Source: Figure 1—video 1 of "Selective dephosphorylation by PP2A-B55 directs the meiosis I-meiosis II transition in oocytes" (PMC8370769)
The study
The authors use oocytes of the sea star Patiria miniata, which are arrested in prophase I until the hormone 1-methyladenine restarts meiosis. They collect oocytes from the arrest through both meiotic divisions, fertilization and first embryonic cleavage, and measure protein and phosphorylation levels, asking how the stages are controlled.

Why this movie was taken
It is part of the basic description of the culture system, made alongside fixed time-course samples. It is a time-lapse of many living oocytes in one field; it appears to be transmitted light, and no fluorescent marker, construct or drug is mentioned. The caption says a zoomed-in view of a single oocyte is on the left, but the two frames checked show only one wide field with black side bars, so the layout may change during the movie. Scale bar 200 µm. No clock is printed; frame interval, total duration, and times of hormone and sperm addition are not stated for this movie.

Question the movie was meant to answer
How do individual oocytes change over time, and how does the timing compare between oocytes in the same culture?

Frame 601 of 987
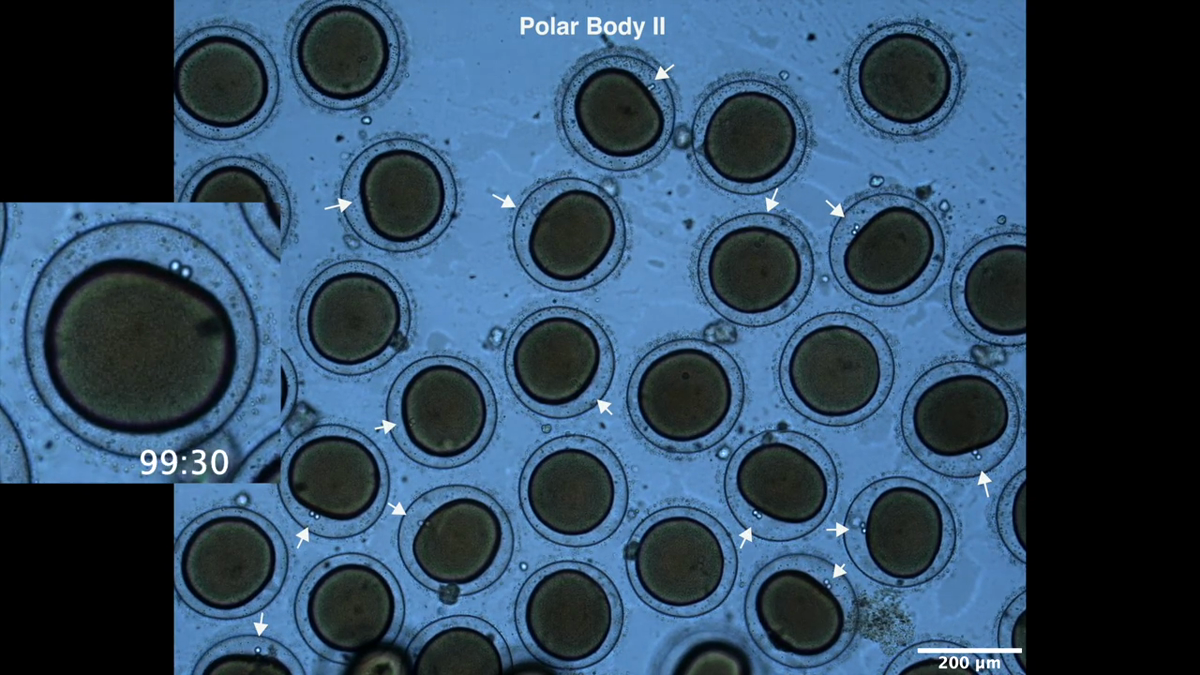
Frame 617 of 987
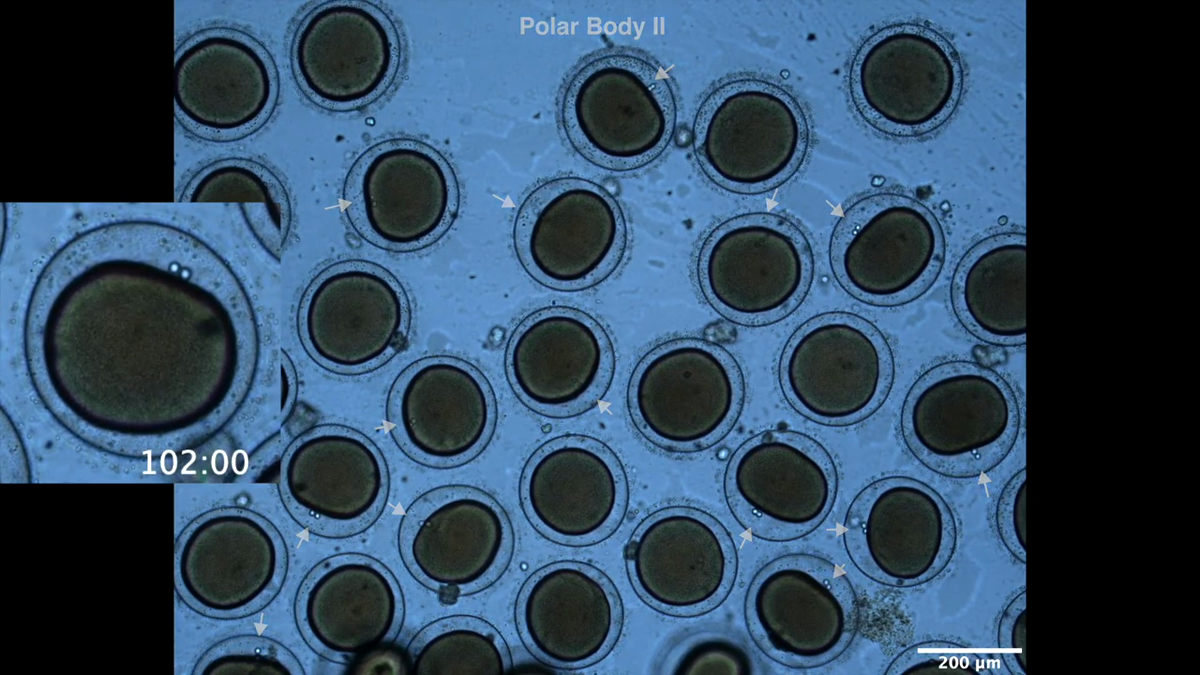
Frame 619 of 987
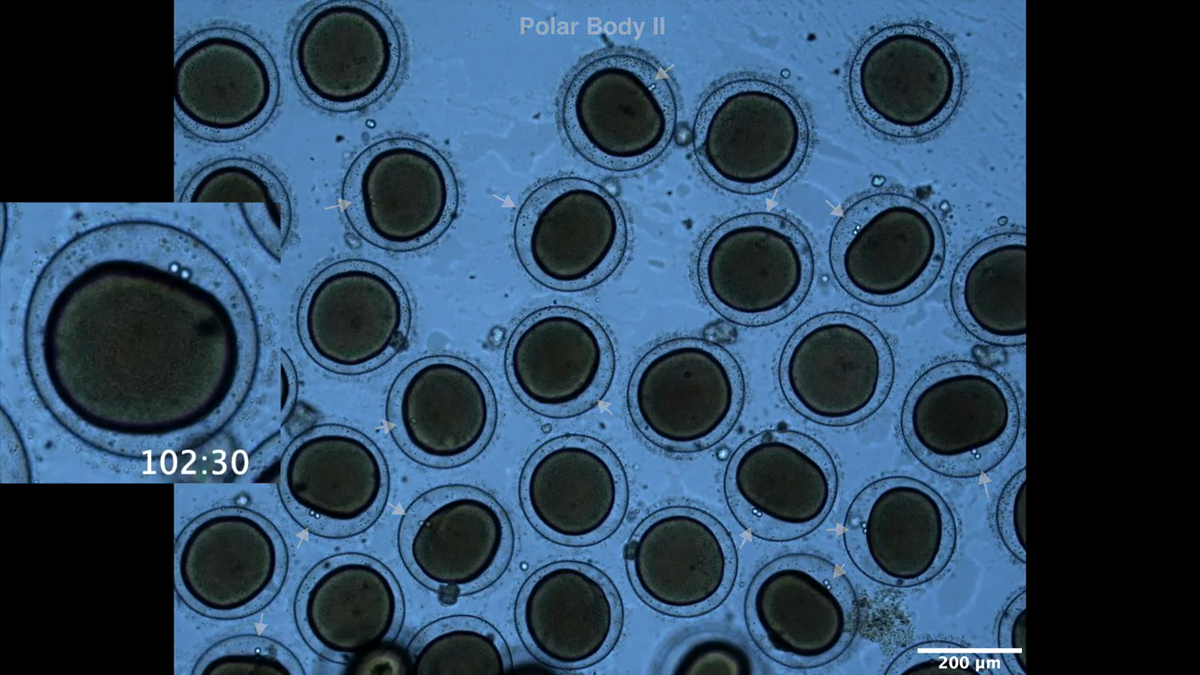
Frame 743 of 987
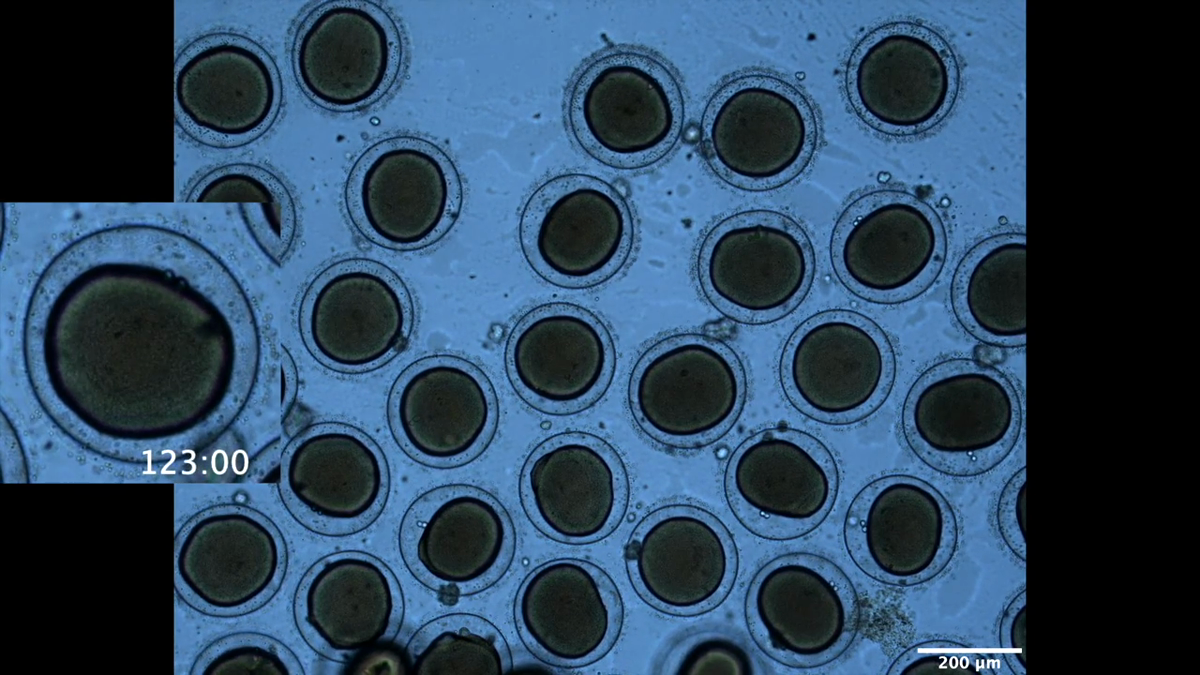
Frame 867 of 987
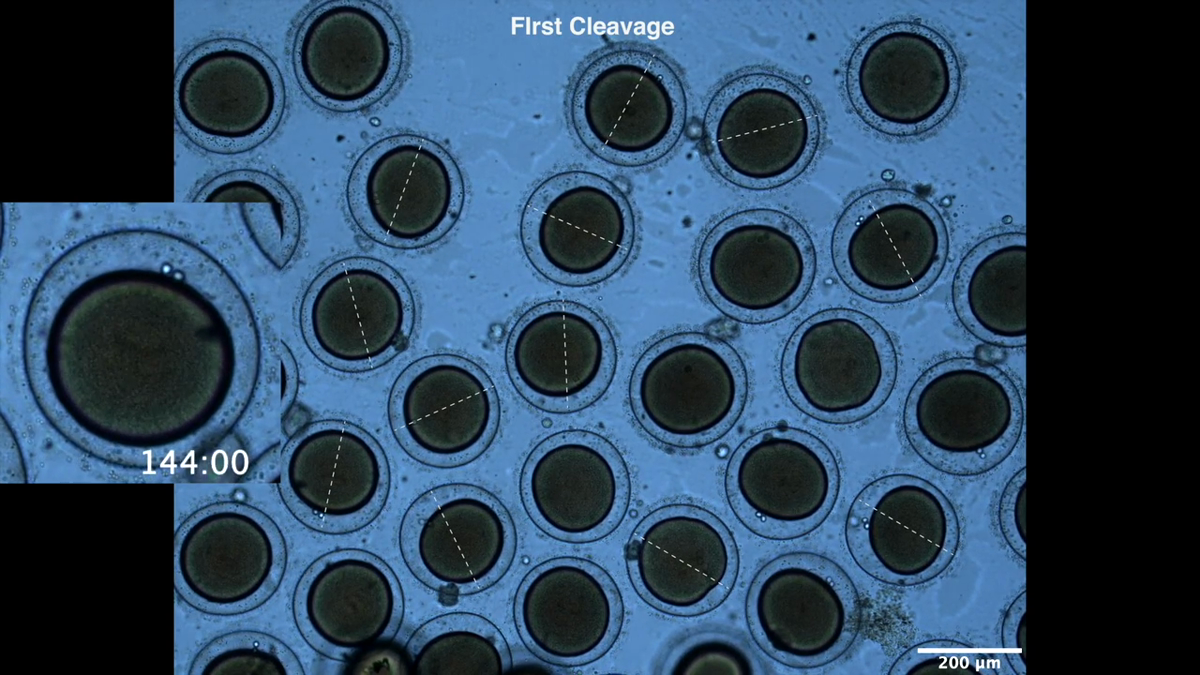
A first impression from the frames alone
Culture-wide deformation between meiosis II and first mitosis peaks well after the second polar body and reverses before cleavage. Seen: zygotes flatten or become oval, mostly peaking at 108:00–115:00, then smooth out by about 133:30–137:00 without dividing. Established: in other sea star oocytes, falling Cdk1 activity permits Rho-driven contraction in meiosis. Inference: the delay is too long for polar body pinching alone and suggests a cell-cycle-timed mechanical state, such as a soft interphase cortex, a slow contraction or growth of the sperm aster pushing on the cortex. Pooled proteomic samples from this interval could contain a cytoskeletal phosphorylation state that the named stages would miss.

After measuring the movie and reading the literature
Sea star eggs squash pole-to-pole after meiosis
In one filmed dish, 19 of 21 measurable sea star zygotes became more oval after finishing meiosis, most at about 112 minutes, in a way that fits squashing along the axis marked by the polar bodies, and most lost much of the extra ovalness before they divided.

The cause is untested: there is one movie, one dish, no perturbation and no molecular readout. What can be judged is shape and timing.

The first reader saw zygotes become oval between the second polar body and first cleavage. That is real: 19 of 21 measurable cells gain more than 0.05 in aspect ratio, with a median peak at 112 min. The culture median goes from 1.035 at 89 min to 1.17 at 113 and 1.07 at 141. Recovery is partial; 7 of 22 cells remain above 1.10 at 136-140 min, some of them already oval beforehand.

The geometry is informative. Polar bodies mark the animal pole, and they lie within 20 degrees of the short axis in 10 of 13 labelled cells. Outlines shrink in 9 of 13 cells with visible polar bodies and grow in 7 of 8 without them. One shape, flattened along the animal-vegetal axis and seen from different sides, explains most of this; the exceptions show the fit is imperfect. In the ten best-aligned cells both poles move in by about 10% and the equator widens by 5%. Those cells were chosen for alignment, so this illustrates the shape and does not prove the axis.

Flattening starts near polar body II, timed by eye in three cells, and builds for about 20 min more. Equal vegetal flattening makes pinching alone insufficient. Peak time follows each cell's later elongation (rho 0.62), but the link is significant only in the 8 cells without visible polar bodies. Individual cell-cycle control is thus only partly supported.

The kind of event is known. Starfish oocytes collapse along this axis for minutes around polar body formation, and contraction waves driven by Cdk1 loss, Rho and myosin accompany meiotic exit, one being listed at the end of meiosis II. What is left as new is the duration, about 45 min, in this species and interval. The vegetal pole led in 5 of 10 aligned cells, so a slow tail of that wave is not excluded.

I infer a mechanical state of low Cdk1, by contraction or softening. The passages and figures checked in the source paper do not report it. Its 2-PN sample probably falls in or near the interval, contrary to the first reader's suggestion. Decisive tests would be myosin and Rho imaging with ROCK inhibition after polar body II, and activated unfertilized eggs to remove the sperm aster.

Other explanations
1. Slow tail of the known end-of-MII contraction wave (SCWb II), about 25%. For: same axis and phase; a smaller version follows MI; the vegetal pole reached half-shortening first in 5 of 10 aligned cells, both together in 4, animal first in 1, which leans the way the known wave travels. Against: median lag only -1 min (range -6 to +6, 2 min sampling); the described MI wave lasts 7 min, whereas this lasts about 45 min. Not excluded.
2. Sperm or zygotic aster pushing, about 10%. For: pronuclear timing. Against: axis follows polar bodies in 10 of 13, and a smaller similar flattening follows MI. No microtubule readout or unfertilized control.
3. Gravity sagging of soft cells, under 5% as sole cause. Against: outline shrinks in 9 of 13 cells with visible polar bodies. For a contribution: 4 of those 13 grew.
4. Envelope compression, under 3%. Against: cells inspected sit free in a wide space. Envelope removal untested.
5. Polar body pinching alone, under 5%. Against: vegetal pole flattens as much as animal, and the peak is about 20 min later.
6. Artefact, under 2%. Frame repeats are regular and threshold drift small; area changes of both signs in one field argue against focus or scaling. Jumps in cells 3 and 20 are segmentation errors.

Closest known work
Nearest, PMC3832532 (opened by passage; starfish Asterina pectinifera): the oocyte 'collapsed along the animal-vegetal axis' before polar body bulging and again 4 min after bulge onset, spherical again after 6 min. Same axis and global shape; four oocytes, minutes long. LEFT AS NEW: in P. miniata, after polar body II, a rise over about 20 min and decline by about 140 min, in 19 of 21 zygotes of one dish. 
PMC5636809 (opened by passage): four shape waves in starfish meiosis including SCWb II; the prominent MI wave is a 7 min travelling band from Cdk1 loss through RhoA/Rok/myosin II. Its Fig. 1a covers 'complete meiosis'; I read only the caption, so it may already show this flattening.
PMC6264906 (opened by passage): axisymmetric deformation that 'persists for several minutes' after the MI wave. Shorter, MI.
PMC7705106 (opened by passage): P. miniata MI contraction wave; no post-MII flattening in those passages.
PMC9380389 (opened by passage): P. miniata first cleavage aligns with this axis; no zygote flattening in those passages.
PMC12542822 (opened by passage): starfish meiosis phosphoproteomics; no such shape change in those passages.
Lead not opened: Ikeda, Nemoto and Yoneda 1976, periodic surface tension in the starfish meiotic cycle (title).

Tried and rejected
Area as one culture-wide readout: the median hardly moves (+1%) because cells change in opposite directions; splitting by polar-body visibility resolved it. A shared jolt behind step-like drops near 120-127 min: drop times differ between cells (frames 713-801), with only a small frame-difference blip at 751. Clear vegetal-to-animal travel: not found, but not excluded (5 of 10 vegetal first, 4 together, 1 animal first). The all-cell timing correlation as clean evidence: weakened by the split in a check. The radius map as independent proof of axis: rejected, since its ten cells were the best aligned. Dark rim crescents at 107-127 min in some cells: not pursued.

